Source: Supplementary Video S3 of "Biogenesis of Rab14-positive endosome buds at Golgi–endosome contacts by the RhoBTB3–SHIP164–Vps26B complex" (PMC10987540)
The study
The authors use cultured human cells to ask which membranes the bridge-type lipid transporter SHIP164 and its partner proteins work on, and what they do in endosome sorting. RhoBTB3 is an ATPase found peripherally on the Golgi.

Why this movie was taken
It follows RhoBTB3-labelled Golgi vesicles relative to the endoplasmic reticulum (ER) over time; companion movies do the same with early endosomes. It is a live HEK293 cell with no knockdown or drug stated, expressing Halo-RhoBTB3 (green, RhoBTB3-positive Golgi vesicles) and ER-tagRFP (magenta, ER), imaged by confocal microscopy. Left panel: green channel alone; right panel: the same field with green and magenta merged. Frames are 14 s apart, 26 frames, with a printed clock (min:s) running from 00:00 to 05:50. A scale bar is drawn at lower right of the merge; its length is not stated for the movie (2 µm in the related figure's insets).

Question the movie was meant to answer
How do RhoBTB3-labelled Golgi vesicles move and change over time, and what is their spatial relation to the ER, including whether and for how long the two are close together?

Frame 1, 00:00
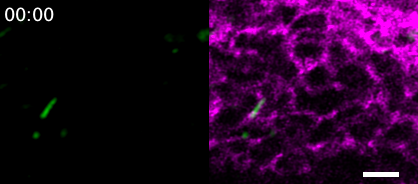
RhoBTB3, an atypical Rho-family protein that hydrolyses ATP, marks membranes at the edge of the Golgi and acts in endosome-to-Golgi transport; some of it also lies on early endosomes (PMC4931677). Around these membranes the ER spreads as a continuous network of tubules and sheets, leaving gaps occupied by other organelles and cytosol. In other work, ER contacts hold two bilayers tens of nanometres apart, close enough for bridge-type proteins to pass lipids. SHIP164 carries lipids, but an earlier study found it on small vesicle clusters rather than at contacts between two organelles, and left open a transient link to the ER (PMC9067936). The movie asks whether RhoBTB3 vesicles stay beside the ER as they move and change shape; it can show persistent proximity, but confocal resolution cannot prove a contact or lipid transfer.

At the start, RhoBTB3 sits on a few separate carriers rather than a Golgi ribbon, so this is probably peripheral cytoplasm. The most prominent is a straight, rod-like carrier, probably a tubule drawn out along a microtubule, with two rounder vesicles nearby. ER-tagRFP overlaps part of the rod, especially its end nearer those vesicles, while the vesicles lie at or near thinner ER strands. Other, mostly dimmer RhoBTB3 structures lie within or beside the densest ER. One frame cannot tell a lasting association from chance overlap in such a crowded network.

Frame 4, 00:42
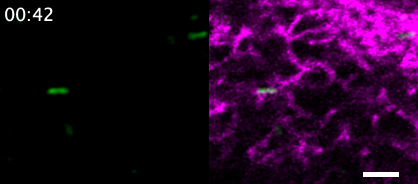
The rod-like RhoBTB3 carrier behaves as a free-moving organelle rather than a tubule growing from a fixed donor: it changes place while keeping roughly the same length. It travels nearly a scale bar, more than its own length, toward the dense ER in the first 14 s, slows and bends slightly, then backs up partway and turns by about 45–50° by 00:42. Motors of opposite direction, or a switch between microtubules, could produce this; a pull from the moving ER is another possibility.

The ER remodels just as quickly, its tubules and gaps rearranging between frames, yet ER signal overlaps or borders the rod throughout, and more strongly than at most other places nearby. At 00:42 the rod lies in line with an ER tubule, overlapping it along much of its length. Association through such movement makes chance overlap less likely, without proving tethering.

Only one of the two nearby vesicles is still evident; fusion or loss of focus cannot be separated. In the dense ER, an elongated carrier is now evident close to where a blurred one was cut off by the field's edge until 00:14, so it need not be new.

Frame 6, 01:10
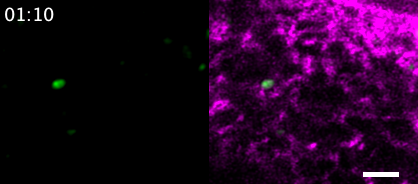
The main RhoBTB3 carrier changes shape while nearly stationary: within 14 s the rod becomes a compact, brighter oval about half its former length, and by 01:10 it is slightly larger and wider. Its summed RhoBTB3 signal stays within about 10% of the rod's, so the same labelled membrane is probably packed more tightly, with no sign of recruitment. A tubule stretched by motors would recoil this way once a motor let go. A rod or flattened sac tipped on end could look similar, but would be expected to lose signal from the focal plane; saturation of the brightest frame limits this argument.

The ER tubule in line with the rod loses its continuity by 00:56, yet a small ER patch remains directly beside the carrier, with partial overlap again at 01:10. Proximity therefore outlasts both the shape change and local ER remodelling, although focus may contribute to the tubule's apparent breakup.

Near the dense ER, the elongated carrier dims, then only separate small RhoBTB3 spots remain; fission or focal drift could explain this. The lower vesicle nearly vanishes and returns, favouring focal drift for such brief losses.

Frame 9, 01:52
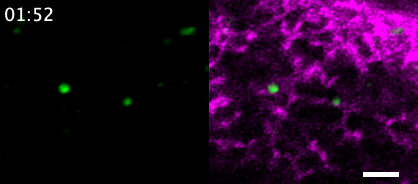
The main RhoBTB3 carrier has switched from travel to local confinement. It jiggles by less than its own former rod length and rounds from an oval into a nearly circular vesicle by 01:52. Its return to a compact form for several frames strengthens the case for membrane relaxation after motor pulling stopped, though an end-on rod remains possible. Docking or tethering could hold it here, as could a simple lack of motor engagement.

ER strands around it keep remodelling, yet ER signal overlaps or borders the carrier in every frame; at 01:52 a patch still abuts one side. ER proximity thus persists as strands change, with no sign that it requires one fixed tubule.

A second round vesicle appears in the sparser ER, at a strand bordering an ER-poor gap. It may be the dim spot seen nearby at 01:38, arriving by transport and rising into focus, but another dim spot makes that identity uncertain. An elongated carrier also appears over the dense ER within 14 s, while the lower vesicle fades, so movement through the focal plane is more likely than new vesicle formation.

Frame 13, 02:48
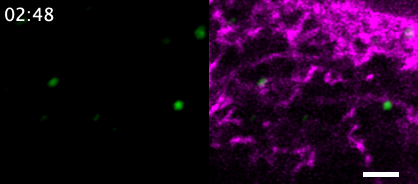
RhoBTB3 vesicles in the same cytoplasm now follow two regimes, confined and travelling. The main carrier makes one short hop by 02:06, then barely moves for 42 s. It shrinks and dims, ending as a small tilted oval; mild restretching, membrane loss or focal drift could explain this. ER beside it persists, and signals overlap at 02:34 and 02:48 even as nearby strands rearrange, which fits docking but doesn't prove a tether.

The second vesicle leaves its ER strand and covers more than a scale bar length in 14 s, probably by a motor-driven run, if it is the same vesicle. None is evident there at 02:20; a bright vesicle appears farther along at 02:34 and backs up by 02:48, so identity across the gap is uncertain. At 02:06 and 02:34 it has only weak ER around it, then borders a faint strand, so close ER association seems intermittent during travel.

Over the dense ER, the elongated carrier becomes irregular, then compact, as it drifts. Overlap there is hard to interpret.

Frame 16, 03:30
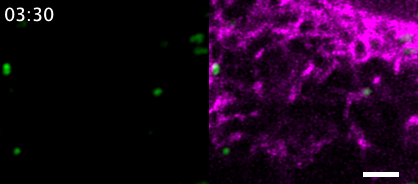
Confinement of the main RhoBTB3 carrier appears to be reversible. The carrier stays beside the same ER neighbourhood through 03:16, becoming round and bright again, so focal drift explains its earlier dimming better than membrane loss. By 03:30 its site is empty and a bright, elongated carrier overlaps ER more than a scale bar away. A resumed motor run with restretching would fit, but 14 s sampling cannot exclude replacement by another carrier. The ER patch that lay beside the carrier stays at the vacated site, so the departure did not tow it along; any attachment there was released or never held.

The second vesicle changes its relation to the ER: it slows, reverses by 03:30 and dims, and from 03:02 ER signal overlaps it. A nearby ER strand reorients as it moves and bends to meet it at 03:30, suggesting coupled movement, perhaps through a contact or a shared microtubule, though chance remains possible.

A smaller vesicle, if the same one throughout, covers about a scale bar, then turns into ER-poor cytoplasm, so close ER association isn't constant. In the dense ER, a second elongated carrier appears already separate, giving no evidence of fission.

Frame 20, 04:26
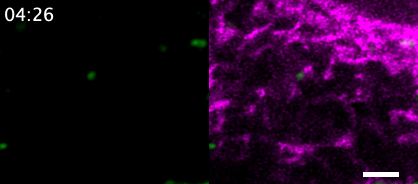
The second RhoBTB3 vesicle switches from a pause beside the ER to a run, so its ER association looks reversible rather than a fixed tether. It creeps for 14 s with ER signal overlapping one side, then drifts back to the tip of the nearby ER strand by 03:58. A similar vesicle next appears more than one and a half scale bars away, too far for slow drift and probably carried by a motor, with identity inferred across the gap. Part of the old strand stays behind at 04:12, so any coupling to it had ended. New ER overlaps the vesicle there, and by 04:26 it has slowed and abuts an ER patch: it exchanged one ER neighbour for another within 14 s.

The carrier taken at 03:30 for the main one is gone by 03:44, near the field's edge, ending that test of association. In the dense ER, the two elongated carriers move against each other, and at 04:26 a two-lobed carrier lies there; touching, fusion or overlap cannot be separated.

The lower vesicle pauses by weak ER, then moves on. At 04:12 a very bright RhoBTB3 body shows at the field's lower edge, then dips almost out of view. A line of faint beads, over a scale bar long, points toward it, perhaps a thin tubule or a file of vesicles on one track.

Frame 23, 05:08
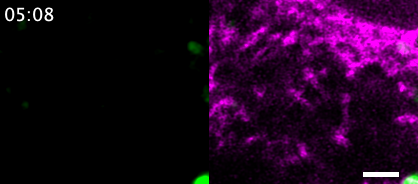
The RhoBTB3 carrier in the dense ER rounds up without the strong shortening seen in the main carrier. At 04:26 it has two lobes side by side; by 04:54 it is wider, and by 05:08 it is dimmer and rounder, while its length hardly changes and it moves less than its own length. Two touching carriers merging or turning, or one membrane relaxing as it tilts from the focal plane, would all fit, so this is weak evidence for release of motor tension. ER signal overlaps it throughout, though that's hard to avoid here.

The second vesicle has gone by 04:40, while the ER patch it abutted remains, so proximity lasted only briefly and the patch did not leave with it; a run or loss of focus could explain the disappearance.

At the field's lower edge, the very bright RhoBTB3 body returns by 04:40 and extends farther in by 05:08, with ER signal inside its outline about three times that just around it. It could be a vesicle cluster or part of the Golgi; part of it is still outside the field. Nearby, one ER tubule persists from 04:40 while the strand joining its base breaks up.

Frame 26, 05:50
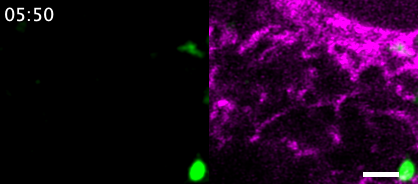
A thin, dim RhoBTB3 rod replaces the rounded carrier in the dense ER by 05:22, half a scale bar away and with little more than half its signal; it partly returns by 05:36 as two lobes. Restretching by motors could do this, but the lost signal also fits a different carrier or focal drift. By 05:50 the structure is three-pointed and its summed signal has more than doubled in 14 s, which stretching alone cannot explain; a second carrier joining or overlapping it, or more membrane coming into focus, is more likely. ER signal still surrounds it.

The very bright RhoBTB3 body drifts fully into view and proves to be a compact oval about half a scale bar long, with a faint tip by 05:50. ER signal within its outline falls to the level of its surroundings, so this association also weakens as it moves, though its saturated signal could hide a vesicle cluster.

The ER lengthens one tubule by 05:36, and a long arched one appears by 05:50, probably by extension along microtubules, or by rising into focus. ER proximity thus persists for some carriers while the network rebuilds, and is brief for others; tethering and lipid transfer remain untested.

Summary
RhoBTB3 marks separate peripheral Golgi carriers that move through a continuously remodelling ER, alternating between runs and confinement. The main carrier begins as a rod, travels and reverses until 00:42, then shortens to an oval by 00:56 while nearly stationary and with almost unchanged total signal. This fits membrane relaxing after motor pulling stops, although a tilted rod remains possible. It stays confined beside the same ER neighbourhood through 03:16, while individual ER strands rearrange. At 03:30 its site is empty, but the ER patch beside it remains.

A second vesicle, its identity inferred across gaps, probably makes motor-driven runs around 02:06, 02:34 and 04:12. It overlaps or borders ER from 03:02 to 03:58, meets new ER at 04:12, and is gone by 04:40 while an ER patch remains. In the dense ER, a two-lobed carrier rounds by 05:08, gives way to a dim rod at 05:22, and is bright and three-pointed by 05:50, perhaps with a second carrier. A much brighter RhoBTB3 body first shows at the field's edge at 04:12 and is a compact oval by 05:50. The ER also shows a long arched tubule by the end.

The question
The movie answers this partly. RhoBTB3 carriers run, pause, reverse and change shape, and their closeness to the ER is real for some but transient. The main carrier overlaps or borders ER in every frame from 00:00 to 03:16; 00:42, 01:10, 01:52 and 02:48 show this best. ER lies beside many random places too, but signal under this carrier exceeds that at about 84% of nearby positions on average, and falls if its track is laid on ER from 56 s earlier or later. At 00:56 and 02:06 the overlap is no better than chance. The second vesicle has only weak ER around it at 02:06 and 02:34, then strong overlap from 03:02; the smaller lower vesicle is near ER no more than expected by chance. Carriers leave ER patches behind at 03:30 and 04:40. Thus proximity can last over three minutes but isn't constant. Crowded ER, 14 s sampling and focal drift limit identity and duration, and confocal proximity cannot prove contact, tethering or lipid transfer.

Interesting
1. The main carrier halves its length in 14 s without travelling (00:42–00:56), and its summed RhoBTB3 signal stays within about 10%. Motor tension may set carrier shape, as opposing motors do for ER-to-Golgi carriers (PMC4021352). Confidence is moderate, because tilting could mimic it and the carriers in the dense ER don't clearly repeat it. Fast volumetric imaging with labelled microtubules, then nocodazole or motor inhibition, would test this.

2. The last RhoBTB3 body is far brighter and larger than the other carriers (04:12–05:50), and a line of faint beads points toward it at 04:12. It could be a vesicle cluster, a Golgi fragment or an overexpression aggregate. I am confident it differs, but not about its identity. Super-resolution, correlative electron microscopy and endogenously tagged RhoBTB3 would distinguish these.

3. The ER mesh becomes sparser, mostly before 02:48, while the dense ER stays bright, so bleaching alone is unlikely. The dense band's smooth outer border also moves inward steadily, by more than half a scale bar, leaving an ER-poor zone that may be the nucleus or the space outside the cell. Slow focal drift or movement of the cell is likely, with real ER reorganisation less certain. DNA and plasma-membrane markers with z-stacks would decide, and show whether changing ER density alters how often carriers appear close to it.

